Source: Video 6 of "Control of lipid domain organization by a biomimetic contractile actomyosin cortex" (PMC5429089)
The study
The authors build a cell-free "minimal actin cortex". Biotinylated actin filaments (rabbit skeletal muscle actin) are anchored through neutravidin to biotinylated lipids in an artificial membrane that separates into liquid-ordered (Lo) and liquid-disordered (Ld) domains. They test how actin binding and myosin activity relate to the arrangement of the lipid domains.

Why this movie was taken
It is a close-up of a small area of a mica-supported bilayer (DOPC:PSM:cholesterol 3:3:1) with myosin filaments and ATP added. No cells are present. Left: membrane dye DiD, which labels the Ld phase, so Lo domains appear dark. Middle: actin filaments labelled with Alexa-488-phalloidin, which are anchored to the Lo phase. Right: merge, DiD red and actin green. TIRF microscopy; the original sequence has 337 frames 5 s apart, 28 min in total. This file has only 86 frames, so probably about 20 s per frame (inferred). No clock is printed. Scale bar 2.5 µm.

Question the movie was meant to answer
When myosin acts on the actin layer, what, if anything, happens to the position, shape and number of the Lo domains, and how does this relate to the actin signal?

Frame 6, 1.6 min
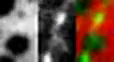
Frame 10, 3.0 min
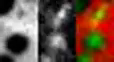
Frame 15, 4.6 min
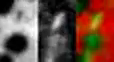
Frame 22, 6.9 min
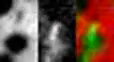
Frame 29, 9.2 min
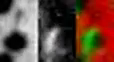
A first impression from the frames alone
A Lo tail grows behind the departing actin bundle and bridges two domains. Seen: the bundle first overlies the small domain, then crosses the Ld strip toward the large domain. Low DiD extends along the same track while the small domain's far end stays put. A faint bridge closes the last gap between 8.2 and 8.6 min, just behind the bundle's trailing end, and the large rim steps outward in the same interval. Known: actin is linked to Lo-preferring lipids. Inference: moving actin may drag a ribbon of Lo lipids behind it through slipping anchors, so that remote domains merge without moving as whole bodies. This is a wake-like route to coalescence, not domain transport. It is one event with unlabelled myosin, so spontaneous fluctuation remains possible.

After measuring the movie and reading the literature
Pulled actin stretches a lipid patch into a neighbour
In one followed event, a tiny ordered lipid patch stretches into a ribbon as an actin bundle moves off it, touches a larger patch and later drains into it, which is what the authors already describe for this movie.

What could not be tested comes first: no myosin-free or ATP-free movie is supplied and myosin is unlabelled, so the cause rests on the experimental design. The timing comes from one event.

In this cell-free membrane, an actin bundle overlies a small liquid-ordered (Lo) patch and then moves toward a large one. The first reader saw an Lo tail form in the bundle's wake and join the patches.

The tail is real. Contrast midway fell from +2 to -21 while control strips did not darken. The clip is a crop of Video 5, so I followed the event at 5 s intervals.

The order is mostly not wake-like. At the -15 and -20 thresholds the tip lay under the bundle, ahead of its trailing edge, through frame 20, and the gap began to fill at 6.9-7.3 min with actin still over it. Three points go the other way. The lead is partly trivial, because the bundle starts on the patch. The edge moved faster than the tip, so the bundle slips relative to the lipids. At a stricter -30 threshold full contact came only near 9 min, level with or just behind the edge. Stretching with slip at the rear fits all of this better than a pure wake.

Elsewhere in the same field, 13 of 13 bridged gaps at the middle threshold (6 of 6 and 12 of 13 at the others) had more actin at bridging than the median matched gap that never bridged. In 9 of 13 the actin there was still at least half its past maximum. But 10 of 13 had more actin before contraction too, the detector missed the target event, and two other field-wide tests were neutral. This supports an association of actin with bridging, not a cause.

After the bundle passed, the ribbon lasted several minutes with little visible actin and drained into the large patch, mostly between 16 and 21.5 min. A faint second actin signal overlaps that, but slow shortening began earlier.

The paper already reports this. The Video 6 legend says a small Lo domain is stretched by actin and pulled toward a larger one until they fuse; Fig. 3F plots this event; the discussion proposes lipid drag and a cost of crossing the boundary. Fig. 2 shows actin alone also reshapes domains. Honigmann 2014, opened in part, covers actin-bound bilayers without pulling in the passages seen. What is left is a timing detail, so the score is low.

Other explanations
1. Wake left by slipping anchors as the main route: about 15%. For: trailing edge moves faster than the tip; last contact at -30 comes at or behind the edge; far end stays put to about 10 min; in 4 of 13 (0.78) and 5 of 13 (0.86) other events actin had dropped below half its past maximum by bridging. Against: at -15 and -20 the tip is ahead through frame 20 and the gap starts filling under the bundle. A mixture, stretch with slip at the rear, fits best.
2. Spontaneous fluctuation or passive coalescence: about 7%. Against: bridged gaps carried more actin than matched ones. For: no myosin-free movie; some elongated domains exist before clusters form (11% at t = 0, 6% at the end); static actin may be enough, since the paper shows actin binding alone reshapes domains (Fig. 2C,D).
3. Unmasking of a ribbon hidden by bleed-through: about 2%. Contrast deepened with actin still bright (frames 13-19); channels were interleaved and bead-aligned. Grey patches under clusters in Video 7 mean some masking cannot be excluded, but it would shorten the apparent tip.
4. Misregistration: about 1% for the tail itself; it would need 0.3-0.6 um along the axis to reverse the order.

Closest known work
PMC5429089 (source, opened): same event and same explanation; this is the nearest known result. What is left is only the timing detail and the gap comparison.
PMC3957580 (Honigmann 2014; opened, passages): actin bound to a mica-supported bilayer gives an actin-correlated Lo/Ld pattern and hinders macroscopic demixing; the passages seen have no motor pulling or ribbons. It attributes incomplete coalescence to interaction with mica, relevant to the slow drain.
PMC12499385 (opened, passages): branched actin on Ld domains of GUVs slows coalescence; opposite outcome.
PMC7175421 (opened, passages): myosin II filaments on membrane-tethered actin; no lipid-domain stretching in the passages seen.
Köster et al. 2016 is cited by the source for Lo domain disappearance; not found in the search and not opened.

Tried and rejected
- Pixel test in Video 5: newly Lo pixels did not clearly carry more past actin than matched Ld pixels (39.6 vs 43.2 near clusters; 14.2 vs 10.5 far away); against or neutral, confounded by rim growth.
- Orientation of elongated small domains to the nearest cluster: 1-6 domains per time point, mean angle 13-49 degrees against 45 expected; inconclusive.
- Gap test without size matching: 8 of 8 and 12 of 12 above the median control; replaced by the matched version. Positive control failed: the target event was not detected, because its ribbon is shallower than the thresholds.
- Frame-by-frame tip tracking in compressed Video 6 was noisy; replaced by 10-frame means of Video 5.
- A straight axis missed the slanted lower ribbon; replaced by a path along the DiD minimum.

